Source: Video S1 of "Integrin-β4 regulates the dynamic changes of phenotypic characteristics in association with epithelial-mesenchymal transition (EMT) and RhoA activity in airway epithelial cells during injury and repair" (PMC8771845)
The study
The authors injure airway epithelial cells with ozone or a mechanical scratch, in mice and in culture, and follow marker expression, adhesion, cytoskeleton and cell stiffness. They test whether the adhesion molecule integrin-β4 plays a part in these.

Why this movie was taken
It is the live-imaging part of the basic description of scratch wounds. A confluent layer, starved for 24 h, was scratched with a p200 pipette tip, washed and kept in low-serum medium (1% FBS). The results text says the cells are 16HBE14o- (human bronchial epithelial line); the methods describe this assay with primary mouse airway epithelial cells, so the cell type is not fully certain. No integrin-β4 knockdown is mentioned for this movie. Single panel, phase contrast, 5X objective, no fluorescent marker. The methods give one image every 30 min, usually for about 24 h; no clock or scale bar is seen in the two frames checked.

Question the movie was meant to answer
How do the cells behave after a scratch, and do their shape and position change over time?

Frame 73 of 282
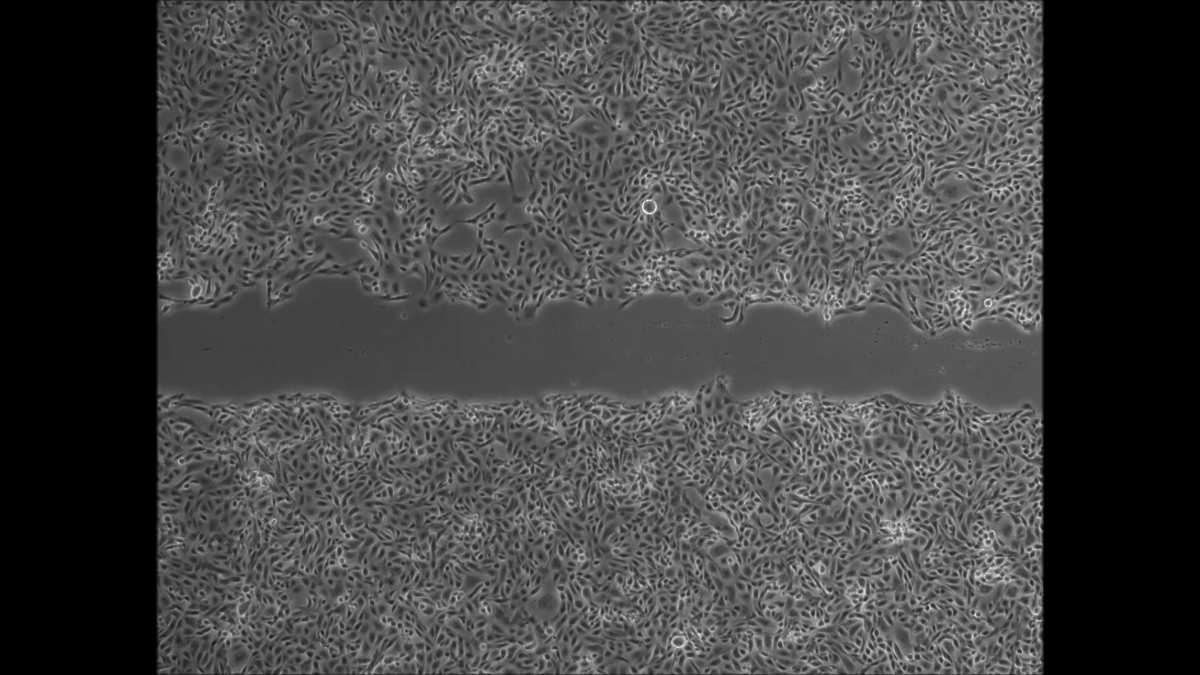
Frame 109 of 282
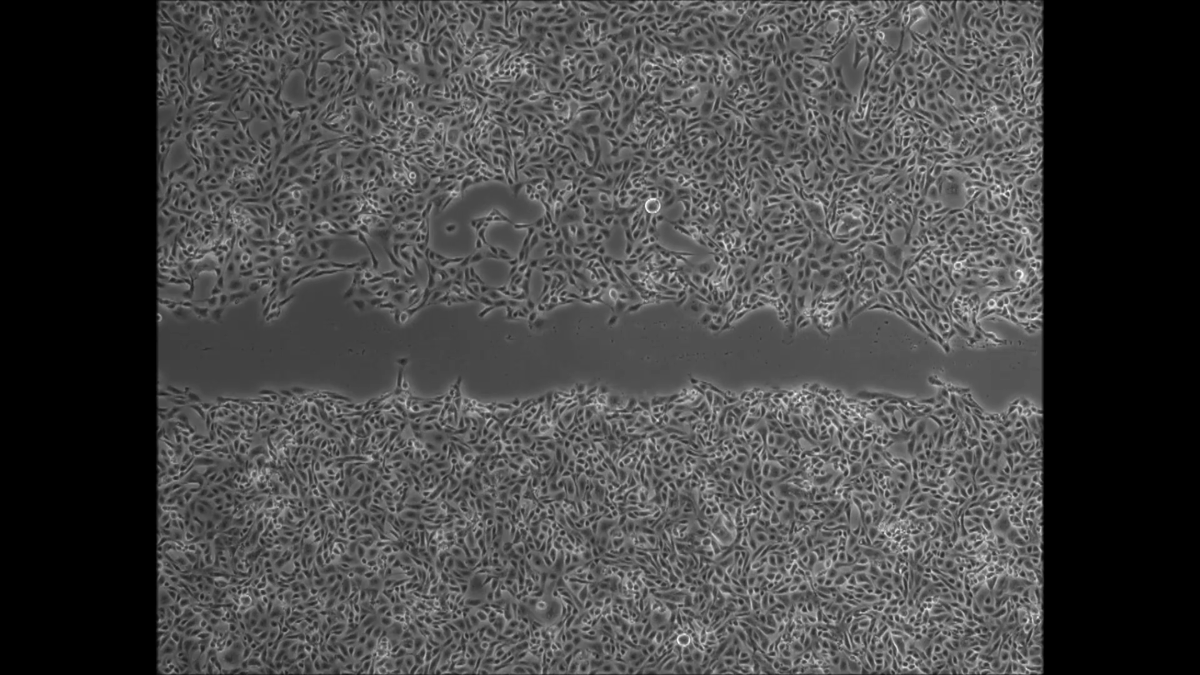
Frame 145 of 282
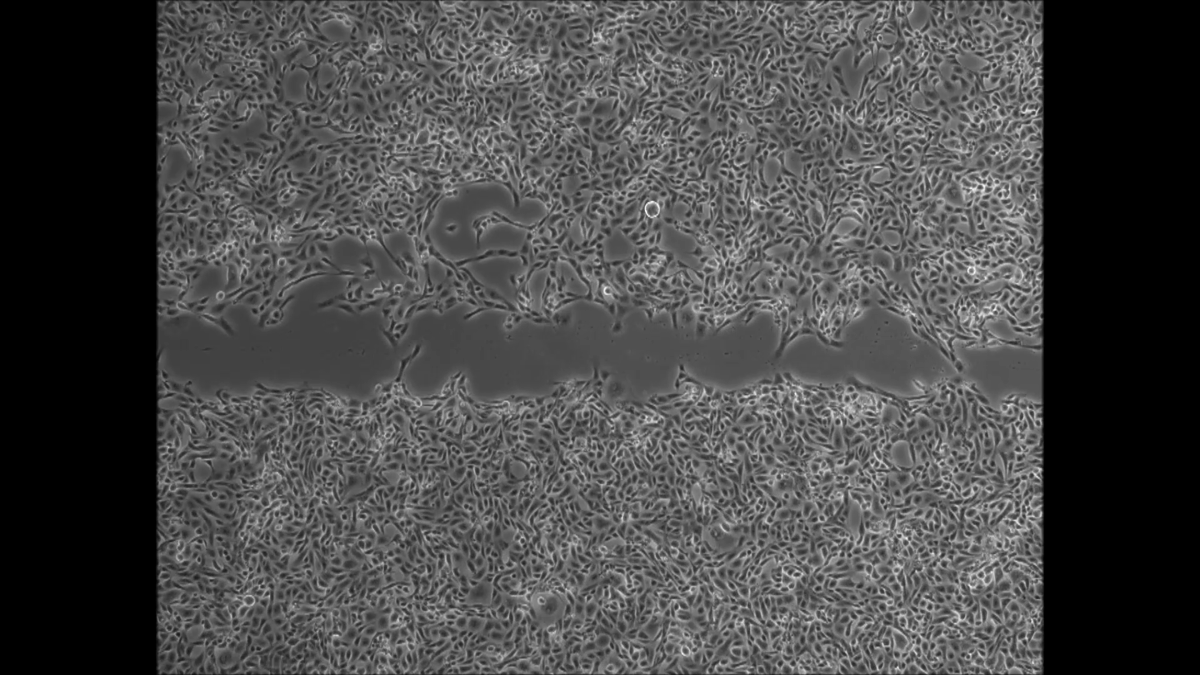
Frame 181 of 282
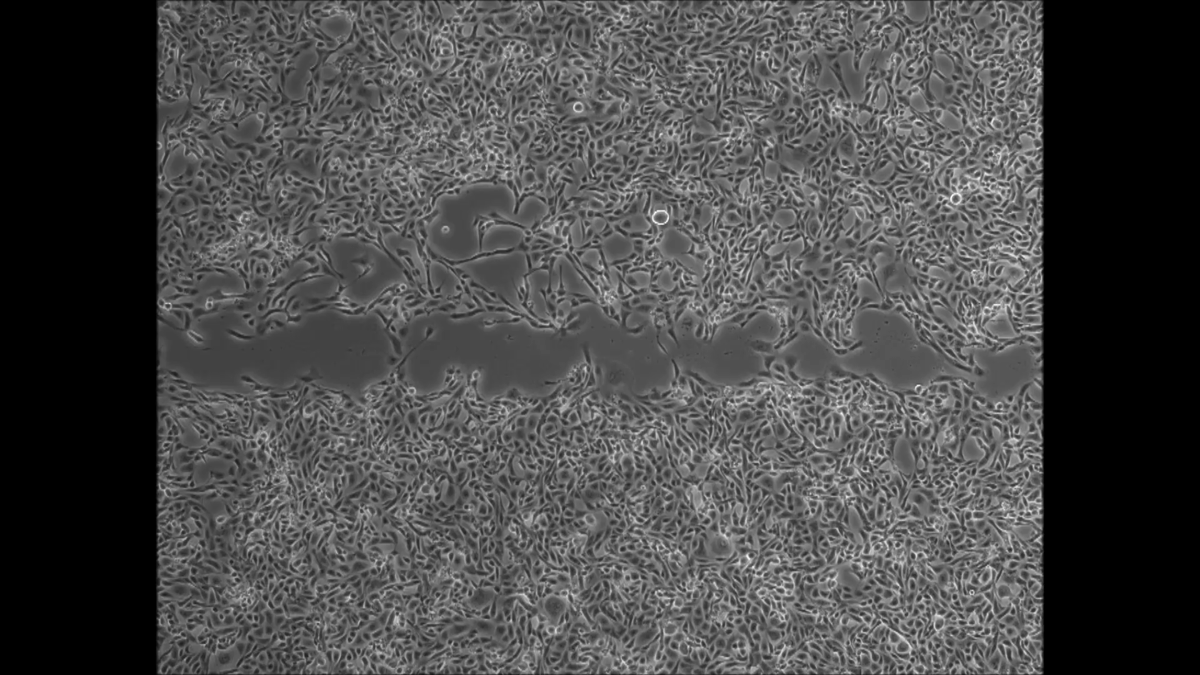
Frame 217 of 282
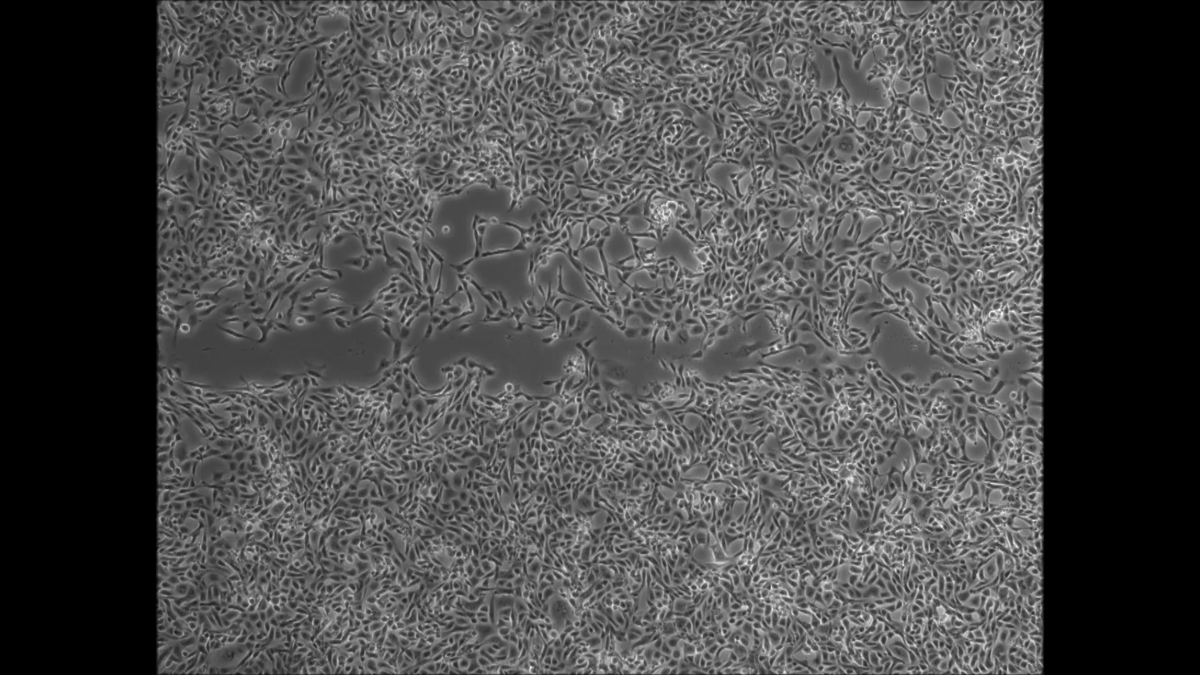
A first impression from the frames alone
One side of the wound tears open behind its advancing front while the other stays mostly continuous. Seen: smooth openings appear behind the upper margin about 4-5 h after scratching, enlarge, merge and persist to the end. Cell strands across them thin, part and spring back into clusters (about frames 73-115, with another early after frame 109). The lower sheet, in the same dish and medium, forms no comparable cluster of openings behind its margin. Known: migrating epithelial sheets carry tension through cell-cell junctions. Inference: forward traction exceeds cohesion or cell supply on one side only, so closing the wound creates secondary defects that themselves need repair. Uneven scratch damage, local cell loss or poorer matrix attachment could also explain the asymmetry.

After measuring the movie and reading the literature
Holes open behind one side of healing wound
In one movie of a scratched airway cell layer, lasting holes open behind only one of the two healing edges, the largest at a sparse spot where front cells move towards the wound while cells behind them move away from it.

The cause is untested: force, junctions, adhesion and recoil were not measured, no second wound exists, and one test of my own explanation failed. What is seen is still clear.

When a confluent airway layer is scratched, both edges move in. Here the upper sheet also opens behind its edge. There are 47 distinct images, about 23 h at the stated interval. Gaps appear behind the upper left-centre margin at 3.5-4 h, merge by 6-7 h and remain at the end. At 9.5 h all 11 of 11 sizeable openings are in the upper sheet, though two lie near the frame edge and three away from the margin. Enclosed area there reaches 6,256 px at 20 h; the lower sheet stays at or below 300 px after onset, with a few small late gaps. Two bridges were seen to part; springing back cannot be shown at half-hour sampling.

The reader proposed excessive forward pull. By 5 h, however, the facing fronts have advanced similarly, 20 and 16 px. The difference lies behind them. Below, cells follow their front. Above, at the main opening, cells near the edge move 10 px towards the wound while those about 100 px behind move 14 px away. Wound debris is nearly still, so this is not drift.

Does this forecast openings? Partly. Nine of 11 openings fall in the top quarter of divergence measured at 0-2 h, before gaps are visible, and 6 of 11 in the sparsest quarter; every one has at least one of the two. A combined score beats all 169 shifted maps of the upper sheet. But only 4 of 11 openings have both features (2 of 11 with 0-3.5 h motion), tiles with both open in 0 of 4 or 1 of 5 cases away from the main site, density predicts little there, and most divergent tiles never open. Stretch at a sparse spot is a fair account of the main cluster, not a rule.

Cell death is not supported: the surrounding cell count rises while the opening band loses cells, and bright bodies are not enriched. Sparse cells simply narrowing remains the main rival.

The paper's text does not mention the openings; its Fig. 5A shows similar unmarked gaps. Strain-driven holes are known in monolayers on soft gels (PMC13469578) and in suspended sheets (PMC11525174). In ten searches of titles and abstracts I found none tied to one scratch edge with flow reversal behind it. This is a modest new instance of a known kind. Scoring early flow and density over many scratches would test it.

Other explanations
A. Low density alone, sparse cells narrowing and exposing gaps (30%). For: upper sheet sparser (95 v 106 detections per 10^4 px; 21% v 4% of tiles below 85); 5 of 11 openings in the lowest density quarter, two of them with little divergence. Against: 4 of 36 low-density-only tiles open; 6 of 11 openings are not in sparse places.

B. Front traction exceeding cohesion on one side, as the reader proposed (5% alone; traction by the front may still contribute). Against: similar front advance (20 v 16 px) and a retreating rear.

C. Local cell death (4%). Against: detected cells in the surrounding block rise from 690 to 789 over 10 h while only the opening band falls, 250 to 205; bright round bodies at the site are no commoner than at comparison sites. Not excluded: a few rounded cells at 3-5 h, no death reporter.

D. Uneven scratch damage or weak attachment (6%). Cells are spread there before opening, but adhesion is untested.

E. Openings covered by very thin cells: texture matches bare wound and rims show a phase halo; unlikely, but no membrane marker, so untested.

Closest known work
Nearest opened: PMC13469578 (passages), a model of spontaneous persistent holes in monolayers, citing MDCK experiments in which holes form on soft but not stiffer gels. Same: collective motion creates large local strain and lasting holes. Differs: no wound, low friction or soft substrate, topological defects.

PMC11525174 (passages opened): off-substrate MDCK sheets rupture when stretched; calyculin makes holes that grow and merge. Differs: no substrate, imposed load or drug.

PMC13290391 (passages opened; abstract): edge traction competes with bulk stress in a wound geometry; no holes in the passages read.

PMC6131553 (passages opened): starved, re-fed keratinocyte sheets flow over long ranges without a wound; no tearing in the passages read.

Abstracts only: PMC6110746 (follower stresses choose leaders), PMC5990758 (backward waves), PMC4660216 (junctions loosen behind skin wounds).

Left as new: holes behind one edge of one scratch wound, with a flow reversal behind that edge before they open.

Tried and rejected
- Low density AND high divergence as a general rule: rejected away from the main cluster (1 of 5 such tiles opens, or 0 of 4 with early motion).
- Density as a general predictor in the upper sheet: not supported outside the site (rho -0.06 to -0.13).
- Divergence as sufficient: rejected (2 of 34 divergent, normal-density tiles open).
- Stronger upper front: not supported (20 v 16 px by 5 h at the site).
- Drift, repeated frames, brightness jump: rejected.
- Cell death: not supported.
- Elastic recoil: not testable at 30 min.
- A divergence summary in a check failed on an indexing error and was redone in a check.

